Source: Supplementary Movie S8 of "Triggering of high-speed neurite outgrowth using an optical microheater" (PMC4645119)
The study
The authors culture hippocampal neurons from rat embryos and use a focused 1,455-nm infrared laser, which water absorbs strongly, to warm a small region under the microscope. They ask how neurites respond to local heating and what mechanisms are involved.

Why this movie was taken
Local heating also sets up convection in the medium, so the effects of flow and of warming need to be separated. The same cell is shown in both panels, in transmitted light without a cell stain. Left ("Flow"): medium is aspirated with a glass pipette from 0 to 60 s to make an artificial water flow; small particles are fluorescent beads that serve as flow tracers. Right ("Heating"): recorded afterwards, with the laser on from 0 to 60 s; a yellow circle marks the heat source. Base temperature 36 °C, laser power 11 mW (about 5 °C of warming in comparable experiments in the paper). The printed clock runs from -10 to 60 s, about 1 s per frame. Scale bar 10 µm.

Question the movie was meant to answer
How do the neurites of one cell behave before and during water flow alone, and before and during local heating?

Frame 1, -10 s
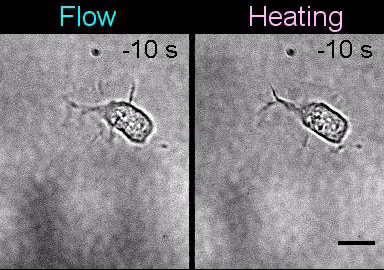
This is a young hippocampal neuron, still close to the stage at which neurites first sprout, with a granular soma roughly 15 µm long and only short, thin processes. In such neurites, microtubules generally form the core, while actin filaments dominate the motile tips and filopodia. Polymerization, motor-driven sliding and adhesion to the substrate together set whether a tip advances or withdraws, and immature neurites normally alternate between the two. Warming could shift that balance by speeding polymerization and motors or by altering channels and calcium entry. It also stirs the medium, so a process might simply be dragged; the pipette-driven flow tests that mechanical explanation in the same cell.

Both panels show baseline, before aspiration or laser. In the flow recording, a main neurite about 12 µm long leaves one end of the soma, with finer processes along its flanks, including a straight one on the upper side. By the later heating recording, the soma keeps its shape and place, but the main neurite ends in a clear fork, again about 12 µm from the soma along its firmer branch, and that straight upper process is no longer evident. The neuron has therefore probably remodelled its processes between recordings, though focus may hide some fine ones. Each panel thus needs its own baseline, and spontaneous motility must be discounted before crediting flow or heat.

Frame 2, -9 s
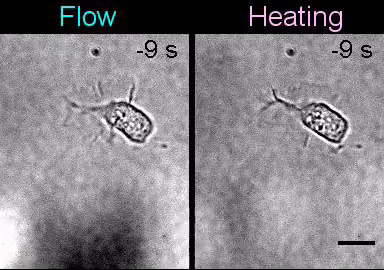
The neuron holds its shape in both recordings: the soma, the main neurite and the fork seen before heating stay in place. The thin branches of the fork and the fine flank processes differ only by a fraction of a micrometre and in how sharply they show, which is no more than filopodial jitter or slight focus change. That fits known rates: even microtubules, which polymerize at about 0.3 µm per second in hippocampal neurites (PMC4805541), would add only a few tenths of a micrometre in one second, which would barely show here.

The broad shadow and bright patch that appear beside the cell in the flow recording are most likely the out-of-focus aspiration pipette being brought into position, not a cellular response. The neurites do not visibly bend or detach as it arrives, so any fluid disturbance from its approach is too weak to move them noticeably. Aspiration and heating are both still nine seconds away.

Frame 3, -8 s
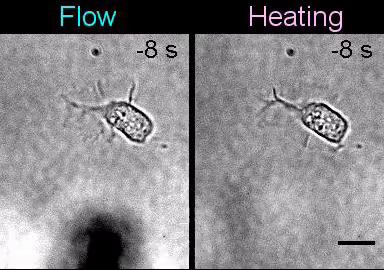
The neuron remains at baseline in both recordings. As the pipette settles into place, its blurred shadow condenses into a compact dark tip about 20 µm from the soma, which supports the earlier reading that the shadow was never part of the cell. The soma and main neurite do not shift toward or away from it. The straight upper process also keeps its angle, so the pipette's arrival exerts no drag large enough to bend these processes. Adhesion to the substrate and the stiffness of the microtubule core probably help them resist it, though the fluid movement may simply be weak. Stronger drag will come only with aspiration.

Before heating, the fork also persists. Its lower branch looks fainter and more finely divided, but this is no larger than the earlier filopodial jitter or focus flicker, and does not establish withdrawal.

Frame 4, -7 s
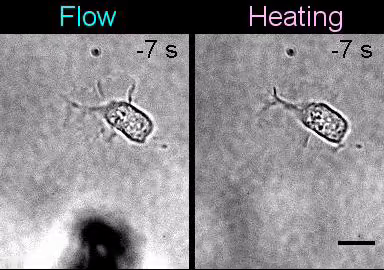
The neuron is still at baseline in both recordings, with no directed growth or withdrawal. In the flow recording, the soma, the proximal main neurite and the two short processes on its upper side keep their positions while the pipette tip sharpens and a bright spot, probably its opening, appears within the shadow. The pipette is therefore still being adjusted, and the attached processes do not lean toward or away from it.

The finest filaments beneath the soma and the far end of the main neurite look fainter. They fade in place, without a tip visibly travelling inward. Filopodia lifting slightly off the substrate, or a small focus change, would explain this better than retraction, which would have to be unusually fast to remove a micrometre or more in one second.

Before heating, the fork and the thin process below the soma persist, so the lower branch's earlier faintness still does not amount to withdrawal.

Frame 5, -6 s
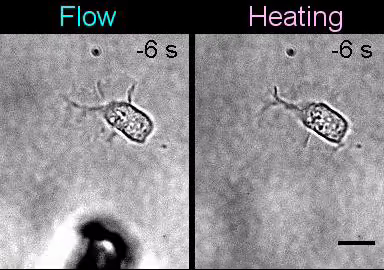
The neuron is still at rest in both recordings, and this second strengthens the case that the recent fading was not retraction. In the flow recording, the main neurite can again be followed as one continuous, gently curved process out to its thin distal end. A tip that had truly withdrawn would have had to regrow far faster than actin or microtubules normally assemble, so the distal segment was probably there all along, moving slightly in and out of focus. The stubby processes beneath the soma also remain.

The pipette's rim and opening sharpen as it nears the focal plane, yet the upper processes keep their angles. Its positioning still does not load the neurites enough to bend them.

Before heating, the fork's lower branch shows as a faint arc still joined to the stem, which also argues against withdrawal. The stem looks slightly more uneven, but that is within frame-to-frame flicker.

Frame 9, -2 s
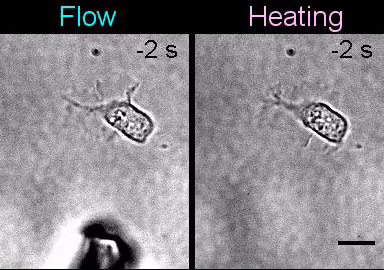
The neuron's process tips are now remodelling on their own, before either stimulus, so the earlier description of it as "at rest" fits the soma and main shafts better than the tips. Ahead of heating, the fork's upper branch changes over successive seconds from one firm, straight process to a fainter, splayed end with several fine twigs. In the flow recording, the process nearest the middle of the soma's upper side similarly develops a small fork at its tip. Filopodial actin turning over and swinging sideways would probably explain both. Tilting out of focus may contribute, but the soma outline stays sharp, so a general focus drift is less likely.

Neither neurite base moves, and the main neurite in the flow recording keeps its length and curve, so there is no net withdrawal. The pipette has largely settled, and the processes show no shared lean toward it. Tip-scale reshaping within a few seconds is therefore part of this cell's baseline; an effect of flow or heat would have to be larger or consistently directed.

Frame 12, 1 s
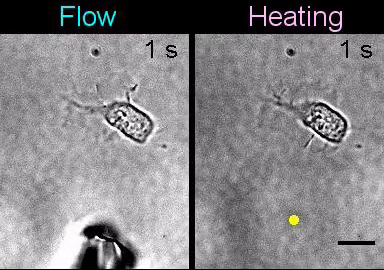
The neuron now meets both stimuli, but one second in its neurites show no directed response. The heat source sits beyond the thin process on the soma's underside, more than 20 µm from the cell body and on the same side as the pipette in the flow recording. The medium itself reports the heat: around the source it darkens by about a sixth in this very frame, and by roughly half as much beyond the cell, as expected if warmed water bends the transmitted light. Heat crosses tens of micrometres of water within milliseconds, so the cell has probably already reached a new, mildly raised temperature, lower than at the laser focus. Any slower response would then depend on channels, motors or polymer assembly.

In the heating recording, that underside process looks firmer and darker, but it was already so at 0 s, before the heat marker appeared, and its length is about the same. Soma granules change contrast at the same time, so a small focus shift is likelier than heat-induced growth. Under aspiration, the forked upper process keeps its base and direction, and the main neurite does not swing toward the pipette, so drag has not visibly deflected it.

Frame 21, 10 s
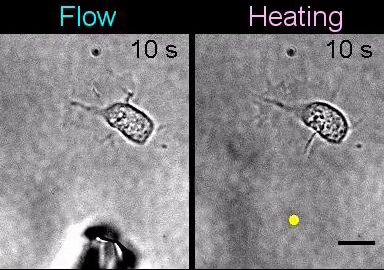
The warmed neuron now shows its first sustained change: its main neurite is advancing. The tip that was a splayed fork at 1 s has become a firm, straight shaft reaching about 4 µm past the old branch point, with fine filaments roughly 3 µm farther from the soma than before. The tip stays advanced across several frames, so it exceeds the earlier jitter. Filopodial actin could be extending while microtubules move into one branch and stabilise it, but unlabelled images cannot show which. The underside process also looks longer, though it fades and returns, so its growth is uncertain.

Under aspiration the same neuron does not extend. The main neurite's faint distal end is lost by 6 s, and the upper process's fork collapses to a blunt stub, suggesting slight shortening. Flow beside the cell is brisk: at 8 s a passing bead smears into a pipette-ward streak about 9 µm long within one exposure, right next to the soma. Near the heated cell, defocused beads travel at about 13–18 µm/s yet still appear as round spots, so the convection is probably slower than the aspiration. They drift toward the soma, not along the advancing neurite. Simple drag therefore explains the extension poorly, although baseline motility could still contribute.

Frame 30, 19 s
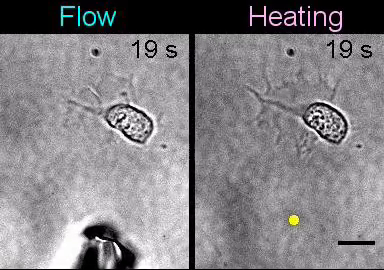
The warmed neuron's main neurite keeps advancing, mostly between 14 and 18 s. From a new bend, about 4 µm beyond the old branch point where the firm shaft ended at 10 s, it now continues as a segment roughly 6 µm long, angled away from the heat source. Gaining that in about four seconds, more than 1 µm/s, outpaces even microtubule growth in hippocampal neurites (about 0.3 µm/s, PMC4805541). The faint strands already pointing this way at 10 s suggest that most of the segment existed as a thin filament, which thickened into view, perhaps as microtubules or cytoplasm entered it.

The faint scalloped border spanning the side filaments suggests a thin lamella, so some processes I treated as separate are probably its ribs. The response is uneven: the underside process nearest the heat splays into several faint strands that reach about as far as the single process did, so it branches rather than lengthening.

Under flow, the main neurite keeps nearly the same length and its distal end is visible again, so its earlier loss was not retraction. The upper processes reshape without bending toward the pipette, which still argues against drag as the cause of elongation.

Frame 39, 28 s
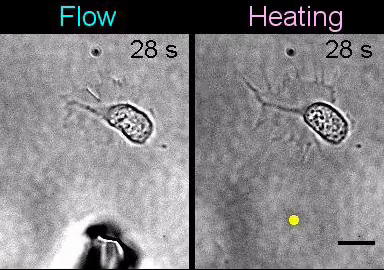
The warmed neuron keeps lengthening its main neurite, but the gain is modest and mostly late. The distal segment holds nearly the same length until about 25 s. By 28 s a thinner filament carries it roughly 2 µm farther, still away from the heat source. The bend where it leaves the older shaft stays in place, so the cell is adding length distally rather than sliding the whole neurite outward. Both segments also look straighter and slimmer, as if under tension; the tip may be pulling on new adhesions. A thin actin-rich filament leading, with microtubules filling in behind, would fit this stop-and-go advance, though neither is labelled.

Warming does not lengthen every process: the longest upper flank process becomes shorter and kinked, and those underneath remain short and faint.

Under flow, the main neurite gains no clear length. Its shaft darkens, with a transient swelling near 25–26 s, possibly membrane or cargo. One upper process fades, but none swings toward the pipette.

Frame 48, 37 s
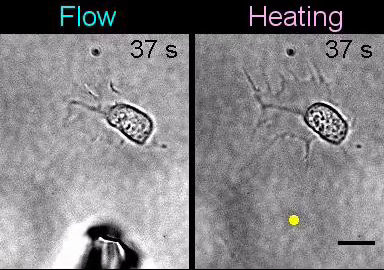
The warmed neuron is now remodelling around its edge as well as at the main neurite. The distal segment gains only about 2 µm in nine seconds, roughly 0.2–0.3 µm/s, which ordinary filament assembly could supply. It also swings to a steeper angle, hinging at a kink about 3 µm beyond the bend, while the bend and the short piece between them stay put. The older shaft and its bend therefore probably remain anchored there. A thinner second branch leaves the same bend on the heat-facing side, so the neurite is forked rather than simply bent.

From about 32 s, the underside processes that were short and faint at 28 s consolidate into a firm, forked process pointing roughly toward the heat source, joined by a thin concave border. Such arcs suggest membrane stretched between adherent, actin-rich ribs. The upper filaments also reorganise, some becoming longer or curved, so I would no longer describe the growth as simply directed away from heat. Warming may favour protrusion more generally, with adhesion selecting which processes persist.

Under flow, the main neurite gains no clear length. One upper process thickens, then appears as a short hook by 37 s, within its usual tip reshaping and not bent toward the pipette.

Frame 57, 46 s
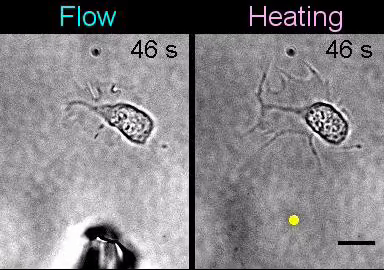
The warmed neuron is now extending and swinging processes around most of its edge, so heating appears to favour protrusion broadly rather than along one axis. The main neurite's distal segment sweeps through nearly 50° at a fairly steady 5° per second about the same kink, and gains a thin tip for a net length increase of 2–3 µm. From soma to tip it now measures about 25 µm along its course, twice its pre-heating length. The base stays held while the tip turns, at a pace close to the roughly 0.016 Hz sweeping reported for growth cone filopodia, where twisting of the actin core is one proposed drive (PMC8960877).

On the underside, the main process lengthens by a few micrometres, mostly between 42 and 43 s. That is too fast for filament assembly alone, so part of it was probably already there and came into focus. It tilts away from the heat source, while the arc beside it firms into a long rib. At the soma's far end, a filament becomes clear and reaches a particle fixed on the substrate.

Under flow, the main neurite gains little or no length. Its base broadens into a cone, probably by cytoplasm moving in, and a short underside process darkens.

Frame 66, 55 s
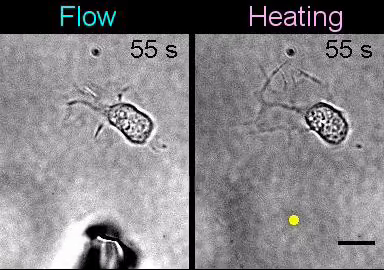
The warmed neuron is now redistributing its processes rather than extending on every side, which tempers my reading of broad protrusion. The main neurite's distal segment keeps sweeping, mostly by 50 s, and ends near the particle above the cell, but its length stays at about 25 µm. Tip steering and adhesion therefore continue without added length.

On the heat-facing side, the longest process, about 9 µm, is still clear at 48 s, breaks up at 49 s, is a double-lined stub of about 5 µm at 50 s and is gone by 51 s. That exceeds ordinary disassembly, so it probably lost adhesion and recoiled, or lifted off the glass; its core turning from dark to bright at 50 s suggests at least some lifting out of focus. The neighbouring rib thickens at its base as the process disappears, then swings away from the heat source toward the main neurite. The far-end filament fades, leaving its particle in place.

Under flow, the main neurite still gains no clear length. Its widened base narrows again, so that swelling was transient. The short underside process firms up, and an upper hook straightens and forks, all within local remodelling.

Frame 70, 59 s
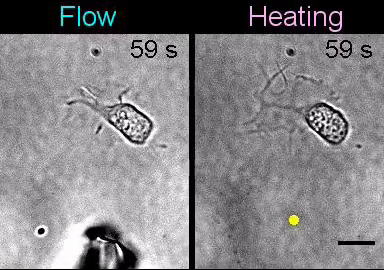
The warmed neuron keeps the length it gained but is adding none: the main neurite's distal segment still ends near the fixed particle, on a plateau that began at about 46 s. Its finer filaments remain mobile. A curved side filament swings across the distal tip to form a crossing, the long upper filament kinks, and the underside rib bends and splits into short twigs. Actin turnover and weak tip adhesion probably drive this, so growth looks episodic rather than steady during heating.

Under flow, the main neurite again gains no clear length and the short underside process loses about 1 µm. The neurite's base widens into a cone again, so that swelling recurs rather than being a single event.

A bead comes into focus as it approaches the pipette at about 7–8 µm/s until 57 s, then turns and moves away at only 1–3 µm/s. It may have settled into slow fluid near the glass, or suction may be failing. Earlier beads smeared into pipette-ward streaks beside this cell, so the control did impose brisk flow, although speed at neurite height remains unmeasured.

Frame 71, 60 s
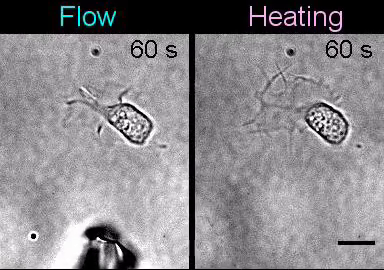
The neuron keeps its extended main neurite as the laser goes off, marked by the loss of the heat-source circle. The distal segment still reaches toward the fixed particle, with its length unchanged, and the finer filaments keep reshaping: the kinked upper one relaxes into a smooth arc and a thin underside strand becomes clearer. The medium around the source regains its pre-heating brightness in this same frame, so the local heat has gone within a second, and the convection it drives should stop just as promptly. A neurite held out only by stirring might have sprung back. Its persistence fits added or newly anchored structure, though one second cannot show whether the gain lasts.

Under flow, the main neurite ends about as long as before aspiration. The bead moves about 2.5 µm farther from the pipette, perhaps because suction is ending. Together, the recordings favour warming over flow as the trigger, but one cell, recorded in a fixed order with different starting processes, cannot exclude spontaneous growth or identify the mechanism.

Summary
This young hippocampal neuron continually remodels thin processes around a stationary soma. In such neurites, actin-rich tips generally explore, adhesions hold, and microtubules consolidate selected paths; none is labelled here. Before either stimulus (-10 to -1 s), tips fork, fade and swing without clear net extension. During flow (0–60 s), the main neurite keeps roughly its 12 µm length, while short side processes reshape and its base repeatedly widens. During heating, the main neurite's tip has advanced about 3 µm by 10 s. A distal segment appears beyond a new bend, mostly at 14–18 s, and lengthens until the neurite reaches about 25 µm at 46 s, twice its starting length; then growth stops although heating continues. The segment sweeps about a kink near the bend. Other filaments form, branch and swing around the cell, including on the heat-facing side. Growth is uneven: one heat-facing process disappears between 48 and 51 s. At 60 s, with the laser off and the heat gone, the gained length persists. Warming probably favours protrusion by speeding polymerization, motors or signalling. In a companion recording under stronger heating, tubulin signal becomes clear inside thin processes around the cell, so microtubules or their subunits may enter such extensions here too.

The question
Mostly answered for this cell. Before either stimulus, the neurites show local jitter and tip reshaping (-10 and -6 s). During flow alone, the main neurite gains no clear length and none bends persistently toward the pipette (compare -6, 10, 46 and 60 s). During heating, the same cell doubles its main neurite and deploys many fine processes, well beyond the baseline changes (compare -6 with 10, 19 and 46 s). Extension is not simply toward the heat source. Flow beads smear into streaks about 9 µm or longer within one exposure, whereas beads near the heated cell move at about 13–18 µm/s and stay round, so aspiration was probably the faster flow; the authors also report reduced flow during heating. This favours warming over drag, though speed at neurite height was not measured. One cell, a fixed order and short baselines leave spontaneous growth possible.

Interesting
First, the distal segment swings through about 80° during 28–55 s, hinging at a kink about 3 µm beyond the bend while the bend stays in place. The base may be an adhesion that lets the tip steer independently of the shaft, and twisting of an actin core, as proposed for filopodia (PMC8960877), could supply the sweep. Sure of the swing, unsure of the cause; label paxillin and actin, or cut the segment and look for recoil.

Second, the long heat-facing process vanishes within about 3 s (48–51 s), faster than ordinary disassembly. It may have detached and recoiled, or lifted out of focus. The disappearance is clear, the cause uncertain; fast three-dimensional membrane imaging with an adhesion label would distinguish them.

Third, under flow, the main neurite's base widens near 46 s, narrows by 55 s and widens again by 59 s without tip advance. Actin waves widen neurites in other hippocampal cultures, but occur only once or twice per hour and travel at 2–3 µm/min (PMC4805541), probably too rare and slow for this. Cytoplasm or membrane may be entering without being converted into length. Moderately sure of the shape change; follow a cytosolic dye alongside a membrane marker, with and without flow.

